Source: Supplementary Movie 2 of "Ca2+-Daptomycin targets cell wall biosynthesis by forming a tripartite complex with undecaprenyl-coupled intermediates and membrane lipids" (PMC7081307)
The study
The authors look for the molecular target of daptomycin, a calcium-dependent lipopeptide antibiotic, using Staphylococcus aureus cells, biochemical assays and model membranes.

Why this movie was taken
It tests daptomycin on cell-free supported planar bilayers of defined composition. There are no cells. Eight panels (4 columns, 2 rows), labelled in the frames. Top: DOPC (neutral lipid) alone, then DOPC with 0.1 mol% C55P, C55PP or LII (lipid II), which are bacterial cell wall precursor lipids. Bottom: DOPC with 0.2 mol% DOPG (an anionic phosphatidylglycerol), then DOPC with 0.1 mol% DOPG plus 0.1 mol% C55P, C55PP or LII. Signal (grey) is BODIPY FL-labelled daptomycin, 50 nM, mixed with 1 µM unlabelled daptomycin and 1.25 mM Ca2+. TIRF imaging excites only a thin layer at the coverslip. Recorded within 3 min (legend) or 5 min (Methods) of adding daptomycin; 100 frames at 60 Hz, about 1.7 s. Each panel is about 32.5 µm wide. No printed clock or scale bar.

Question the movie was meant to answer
How does the amount and pattern of labelled daptomycin on the bilayer depend on its lipid composition?

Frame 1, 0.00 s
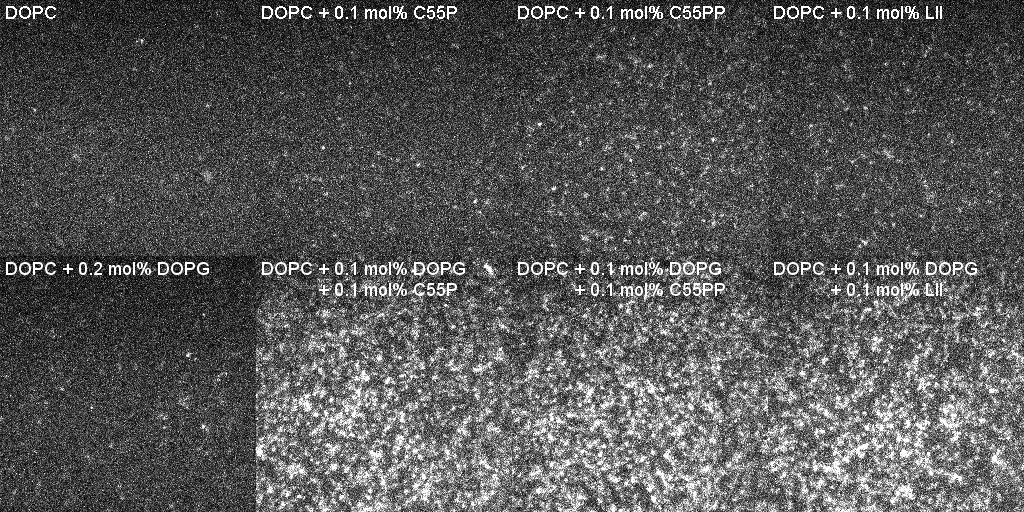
Daptomycin is a lipopeptide that needs Ca2+ to act: other work shows that calcium reduces its net negative charge and helps its fatty acyl tail enter membranes containing phosphatidylglycerol. Here it meets cell-free bilayers of neutral DOPC doped with traces of DOPG and/or the undecaprenyl lipids that bacteria cycle to build peptidoglycan: the carrier C55P, its pyrophosphate C55PP, and lipid II, which carries the finished wall subunit. TIRF reports mainly drug at the bilayer, through the roughly one molecule in twenty that is BODIPY-labelled. The test is whether phosphatidylglycerol, a precursor, or both together recruit it.

Recruitment is already established, since the drug was added before recording. Every bilayer without the pair holds only separate spots, but not equally many: DOPC alone has fewest (about 10), DOPG alone and C55P alone about three times as many, lipid II about 60, and C55PP over 100. Each single lipid thus adds a little binding. With DOPG plus any precursor, daptomycin covers the membrane in dense, uneven patches, about equally for all three; their fading toward the top of each panel probably reflects uneven illumination. Total dopant is 0.2 mol% in the DOPG-only control too, so dopant amount alone cannot explain the jump, which suggests cooperative binding to both lipids. The patches may be drug–lipid assemblies, but one frame cannot separate stable clusters from crowded, mobile molecules.

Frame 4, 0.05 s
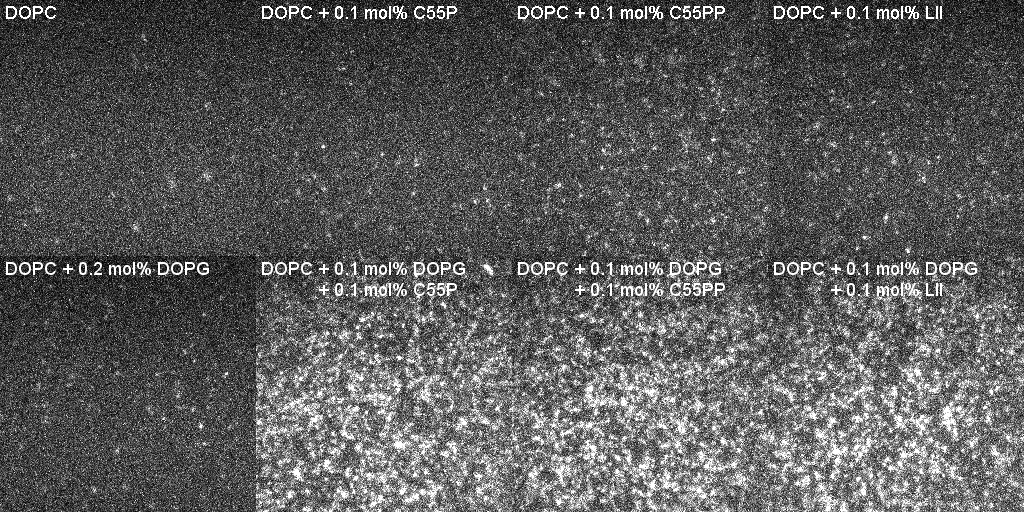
Daptomycin bound to the membranes containing DOPG plus a precursor seems to be mobile rather than fixed in place. Within three camera frames the bright patches change shape and position almost everywhere, while overall coverage stays the same. One elongated bright deposit near the upper edge of the DOPG + C55P bilayer holds still throughout, so the reshuffling is not drift; it is probably a stuck aggregate. Lipids in fluid DOPC bilayers typically move a few tenths of a micrometre per frame at this rate, enough to rearrange crowded labelled molecules. Small drug–lipid complexes that diffuse would look the same. Rapid exchange with solution and camera noise could contribute.

This weakens the reading of the patches as large, static assemblies. On the sparse bilayers, a few spots persist while others come and go, which could be brief binding or diffusion. The ranking between compositions is unchanged, as expected when 50 ms is short compared with the minutes since addition.

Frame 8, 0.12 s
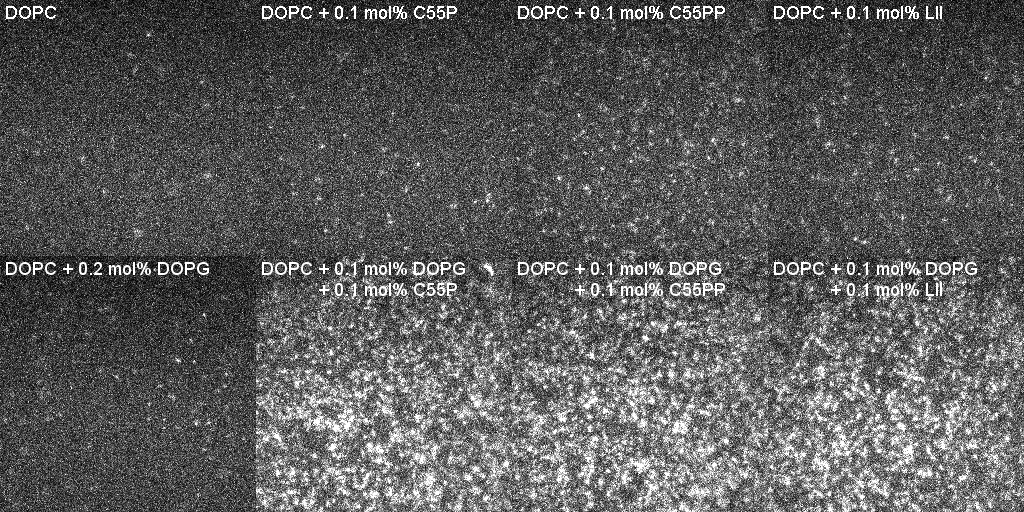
Daptomycin on the DOPG-plus-precursor bilayers keeps rearranging while its total coverage holds, so over these 70 ms the system looks near steady state. The bright pattern loses roughly half of its remaining resemblance with each camera frame. That gradual loss favours crowded mobile molecules or small complexes over large fixed domains, and over camera noise alone, which would leave no resemblance between frames.

One site complicates that picture. On the DOPG + lipid II bilayer, a bright, elongated accumulation a few micrometres long stays in roughly the same place through every frame, changing outline and weakening by the end. It could be a slower drug–lipid cluster or a membrane defect that traps mobile drug; chance overlap is also possible.

On lipid II alone, a spot near the bilayer's lower edge can probably be followed through the interval as it wanders about a micrometre. That suits a membrane-bound molecule or small complex diffusing laterally, so not all flicker there need be binding and release. The sparse bilayers gain no lasting coverage, so recruitment still depends on DOPG and a precursor together.

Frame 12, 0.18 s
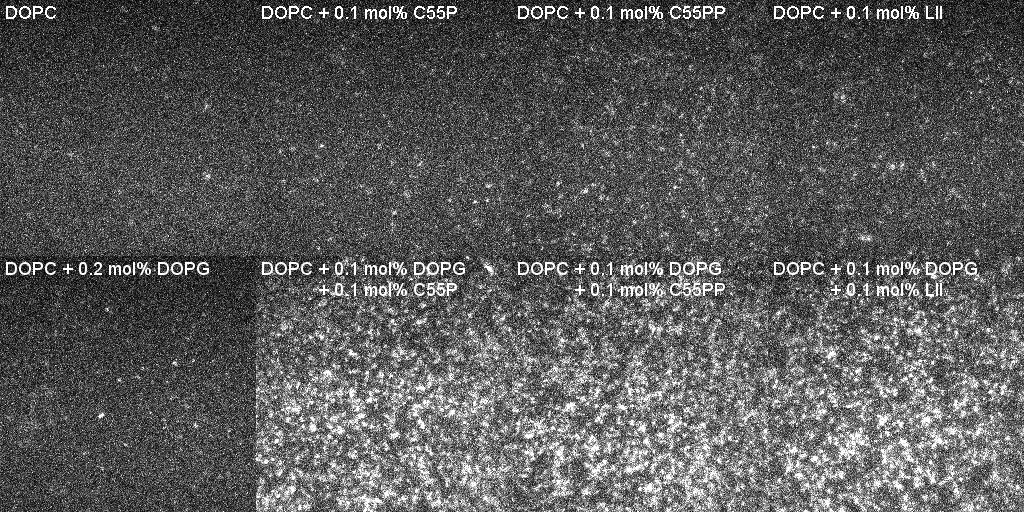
Daptomycin coverage remains near steady state: bilayers with DOPG plus a precursor stay densely covered while their bright patches reshuffle from frame to frame, and no sparse bilayer gains lasting coverage. On DOPG + lipid II, I cannot confidently follow any accumulation several micrometres long across these 60 ms. That makes chance overlap of mobile drug a likelier explanation for the one noted earlier.

Sparse daptomycin on lipid II alone gives a clearer view. Near the bilayer's lower edge, two spots about a micrometre apart converge into one compact bright spot, which then stretches out again. Two diffusing molecules or small complexes passing within optical resolution would do this; a brief association is possible but not shown. By contrast, single spots on DOPC alone and on C55P alone hold their places throughout, so these are probably drug stuck at defects or on the support. Not every persistent spot, then, reports binding to a specific lipid.

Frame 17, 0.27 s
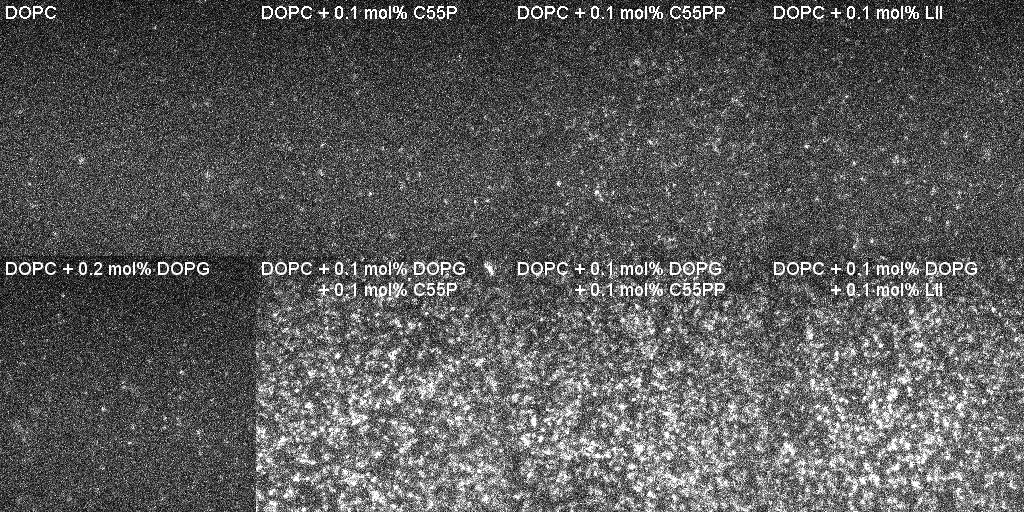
Daptomycin still covers the bilayers with DOPG plus a precursor densely over these 90 ms while its bright patches reshuffle, but its signal there has slipped by roughly 3–6% from the start. DOPC alone has not dimmed, so the lamp is steady. Bleaching of the labelled drug probably explains the slip, though a small net release would look the same. The deposit at the upper edge of the DOPG + C55P bilayer still holds its place, again ruling out drift.

The informative change is on lipid II alone. The drug spot that formed near the lower edge when two spots met stretches and then resolves into two spots about 2 µm apart, which remain separate at the end. If these are the same two, their meeting was a brief encounter or chance overlap, not a lasting cluster. Replacement by newly bound drug cannot be excluded in such sparse signal.

The fixed spots on DOPC alone and C55P alone persist at varying brightness, in keeping with stuck drug. The sparse bilayers still show no lasting gain, so a single lipid type, including DOPG at 0.2 mol%, does not build dense coverage here.

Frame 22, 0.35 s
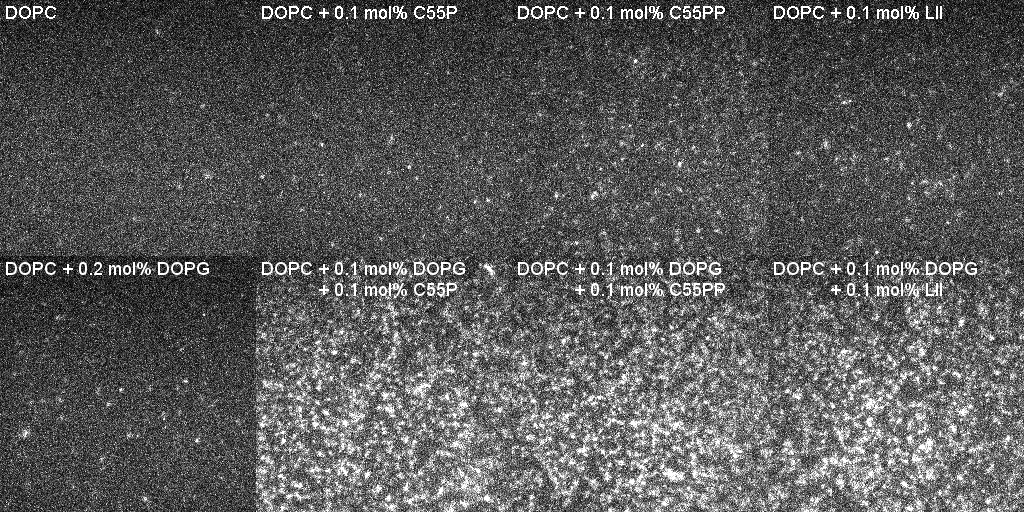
Daptomycin on the mixed bilayers continues its slow loss of signal, now about 5–7% below the start, with coverage still dense and patches still reshuffling. On DOPG + lipid II, one elongated patch keeps a similar shape for two successive camera frames, then loses it. That brief persistence fits crowded molecules or small complexes diffusing in a fluid membrane, and still gives no sign of large, stable domains.

On DOPG alone, a bright daptomycin spot appears near the lower edge in the last two frames where nothing lay within about 2 µm just before, so drug has probably just landed from solution. Higher up, other spots stay within about 0.1 µm throughout and are probably stuck, like those on DOPC and C55P alone. Drug thus arrives and is sometimes retained without a precursor, but does not build into coverage.

On lipid II alone, I can no longer follow both members of the earlier pair to the end; unbinding, diffusion or fluorophore loss could each explain that.

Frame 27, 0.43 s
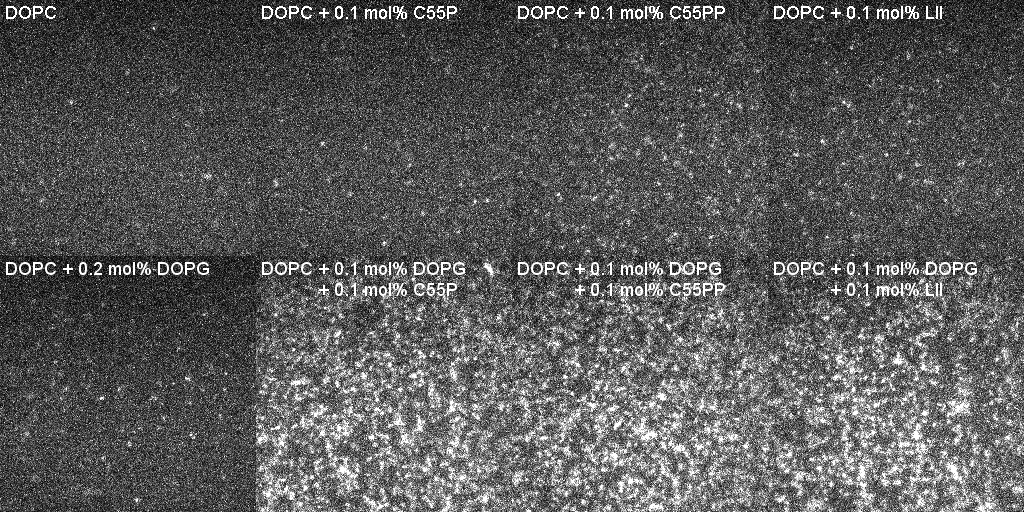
Daptomycin still covers the membranes with DOPG plus any precursor densely while most patches reshuffle, although its signal there is now about 8–9% below the start. No single-lipid bilayer builds up drug.

On DOPG + lipid II, drug signal repeatedly concentrates in a narrow strip a few micrometres long, at roughly the same place in most frames though its outline changes. Chance overlap explains such recurrence less easily, so it remains uncertain as a cause for the similar accumulation noted at 0.12 s. A slower drug–lipid cluster, or a defect that briefly traps mobile drug, could produce it, as could uneven TIRF illumination.

One spot on lipid II alone holds its place throughout, so probably immobile drug occurs there too, beside the mobile spots seen earlier. On DOPG alone, the spot that landed near the bilayer's lower edge shifts by about a micrometre, much as a lipid would in this time, while two spots higher up stay within about 0.1 µm. The landed drug is therefore probably membrane-bound and diffusing. Without a precursor, this membrane can evidently hold drug for tens of milliseconds, yet coverage stays sparse.

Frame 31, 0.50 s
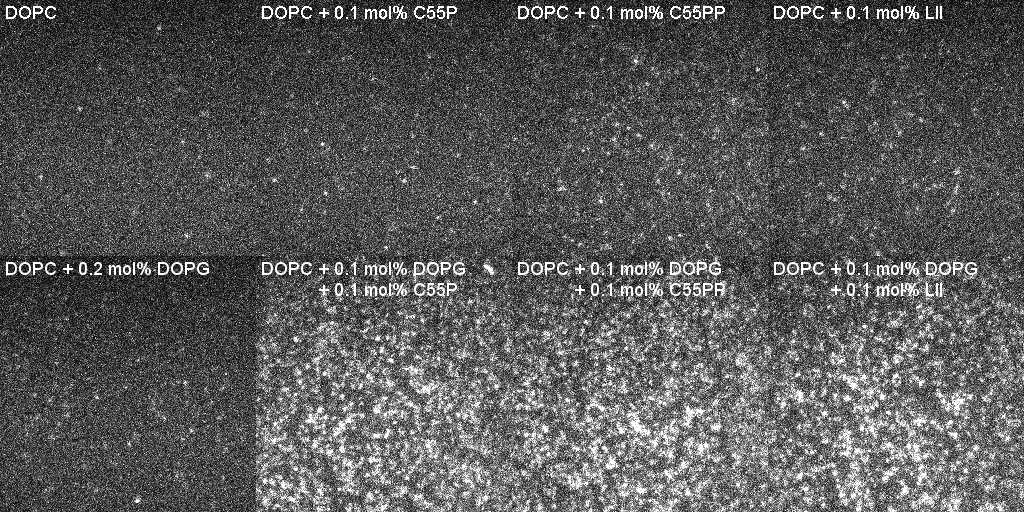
Daptomycin covers the membranes with DOPG plus any precursor densely while most patches reshuffle, with its signal there about 10% below the start. No sparse bilayer gains lasting coverage.

On DOPG alone, the daptomycin spot near the lower edge wavers by about half a micrometre and ends close to where it began. It still steps by a few tenths of a micrometre per frame, far more than the fixed spots higher on the same bilayer, which stay within about 0.1 µm. It is therefore probably mobile drug that happened to stay close, not drug stuck at a defect. Truly fixed spots also occur on C55P and lipid II alone, so immobile retention does not depend on one particular lipid.

On lipid II alone, faint drug signal lines up over about 4 µm in the last two frames. That is too long for one diffusing molecule to smear during an exposure; several neighbouring molecules or a passing aggregate are possible. On DOPG + lipid II, drug is again bright around the earlier strip's position, but its shape changes, so a trapping site remains unproven.

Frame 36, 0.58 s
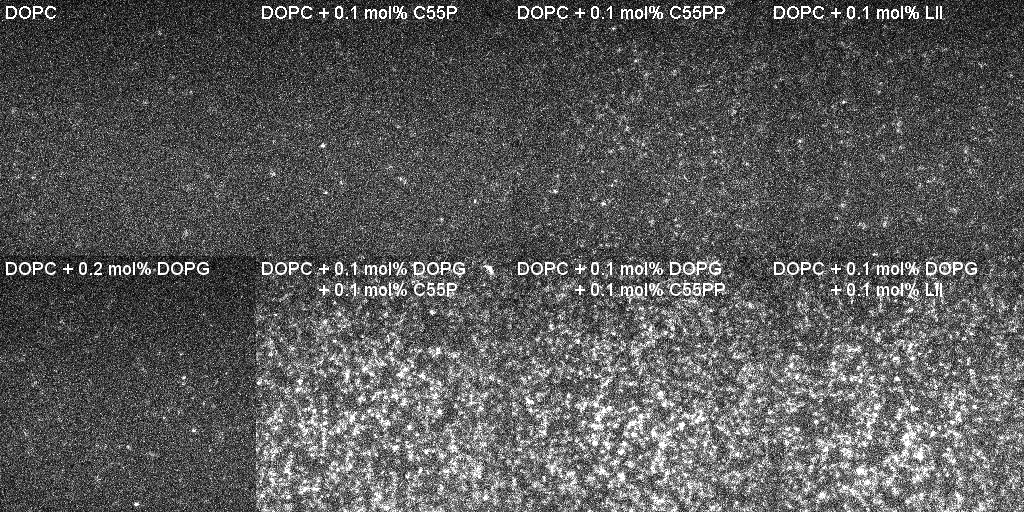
Daptomycin still separates the bilayers as before: membranes with DOPG plus any precursor stay densely covered while their patches reshuffle, and no single-lipid bilayer gains lasting drug. Signal on the mixed bilayers keeps declining slowly, now about 9–12% below the start, which probably reflects bleaching more than a change in recruitment.

On DOPG + C55PP, drug signal briefly forms a curved line several micrometres long near the bilayer's side edge, but its outline is lost within a frame or two. A stable domain would not vanish so quickly, so this is probably a chance alignment of mobile molecules or small complexes. The faint line on lipid II alone has likewise dispersed, which favours several neighbouring molecules over one intact aggregate, though an aggregate leaving the surface remains possible.

On DOPG alone, the spot near the lower edge shifts by up to about 0.8 µm and so is not fixed, whereas spots higher up hold within about 0.1 µm, as do single spots on C55P and lipid II alone. Mobile and stuck drug therefore share the DOPG bilayer.

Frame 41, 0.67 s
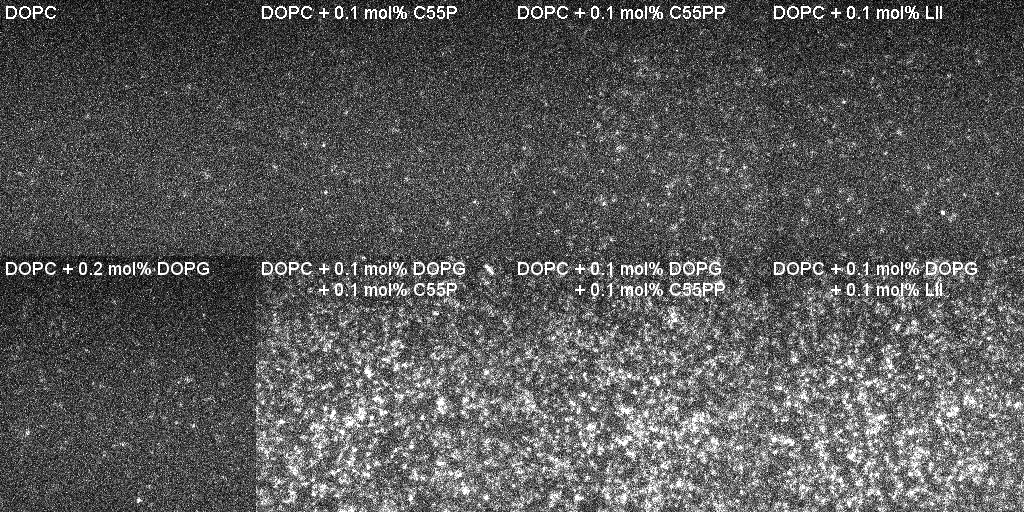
Daptomycin remains densely bound with DOPG plus any precursor while its patches reshuffle, though its signal there is now about 9–13% below the start, and no bilayer lacking either partner builds lasting coverage. No new long-lived accumulation appears on these crowded membranes, which again favours mobile molecules or small complexes.

On lipid II alone, daptomycin forms a compact, bright spot near the lower edge that can be followed over about the last four frames, shifting by roughly half a micrometre. Drug may have landed there and been retained, or a molecule already wandering nearby may have slowed; several labelled molecules in one small complex would also explain the brightness. Four frames are too few to tell these apart, or to show that lipid II itself holds the drug.

A spot on C55P alone stays fixed and is best explained as stuck drug. On DOPG alone, the one near the lower edge still shifts by about half a micrometre, so it stays close but is not immobile.

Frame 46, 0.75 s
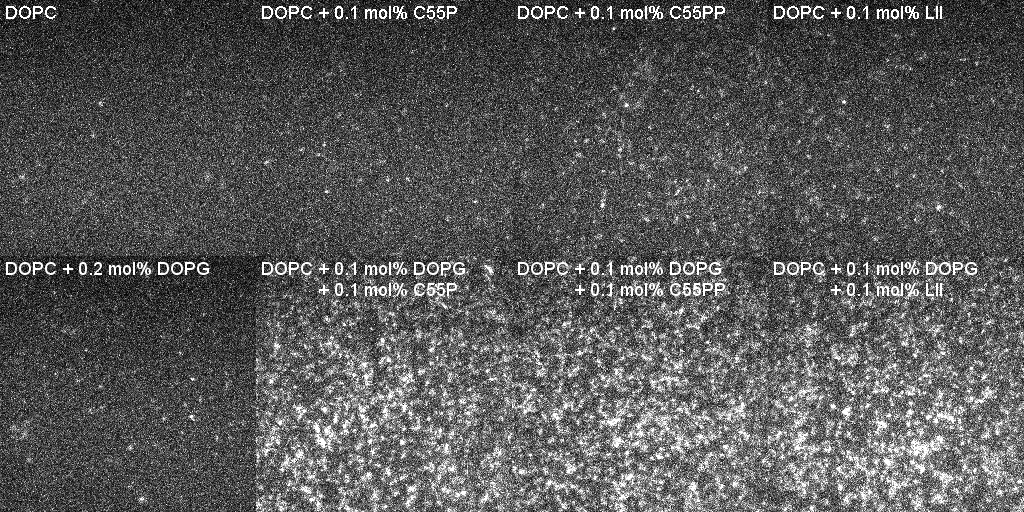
Daptomycin stays dense and reshuffling where DOPG accompanies any precursor, and no single-lipid bilayer gains lasting drug. The slow loss of signal is now uneven: about 16% below the start with DOPG + C55P, 12% with C55PP and 6% with lipid II. Unequal bleaching could cause this, so it does not show that the drug leaves one precursor faster.

The compact spot on lipid II alone persists through these 80 ms and wanders within about a micrometre instead of staying fixed, so it is probably membrane-bound drug still diffusing. Another spot higher on the same bilayer stays in place, so mobile and stuck drug coexist there. Its persistence shows that lipid II-only membranes can hold drug for at least this long, but not that lipid II is what holds it.

On DOPG alone, the spot near the lower edge has ranged over more than a micrometre since 0.50 s, so it is loosely confined or freely diffusing drug. The stuck drug on that bilayer is in other spots higher up.

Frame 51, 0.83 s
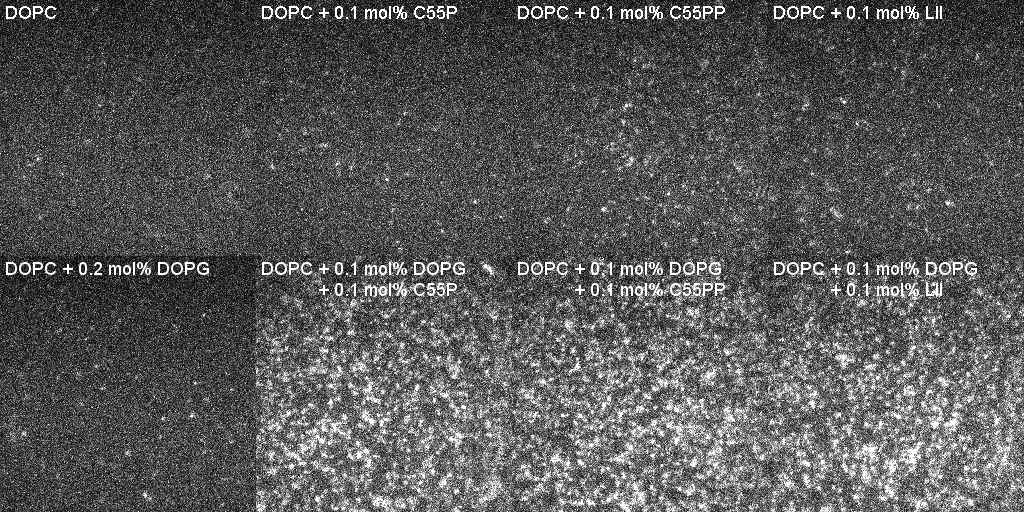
Daptomycin stays dense with DOPG plus any precursor and keeps reshuffling, with its signal about 8–16% below the start, and no sparse bilayer gains lasting drug.

On lipid II alone, the wandering compact spot shifts by about a micrometre early on, then barely moves for the last few frames. Membrane-bound drug may have been caught briefly at a defect, but so short a pause could also occur by chance during free diffusion.

On C55PP alone, at least one drug spot holds its place throughout. On DOPG alone, two or more spots stay within about 0.1 µm, while the one near the lower edge moves by about half a micrometre. Immobile drug has therefore been seen on bilayers with each single added lipid, and on DOPC with none, which strengthens the case that it reflects defects or the support more than a specific lipid partner. Even several such spots on DOPG alone do not approach the coverage seen with a precursor present.

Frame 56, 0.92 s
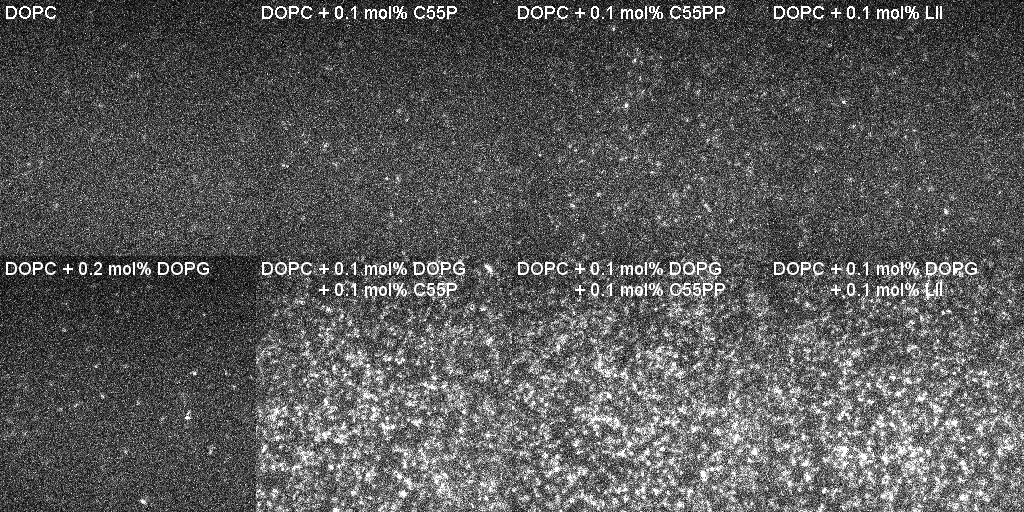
Daptomycin stays dense and reshuffling with DOPG plus any precursor, its signal about 9–16% below the start, and no bilayer lacking either partner gains lasting drug. On DOPG + lipid II, one compact bright patch holds its place for two camera frames and is unrecognisable in the next, so if it was a cluster rather than crowded mobile molecules, it was short-lived.

On DOPG alone, the drug spot near the lower edge shifts by roughly 0.9 µm while spots higher up stay within about 0.1 µm, which excludes drift. It has now lasted over half a second within an area about 2 µm across, so it may be loosely confined, or a slowly wandering complex.

On lipid II alone, the compact spot ends about a micrometre from where it started. A second spot appears about 3 µm away for two frames and is then gone, which suggests brief binding, though diffusion or loss of fluorescence could do the same. A fixed spot on C55PP alone flares and dims without moving, as expected for retained drug.

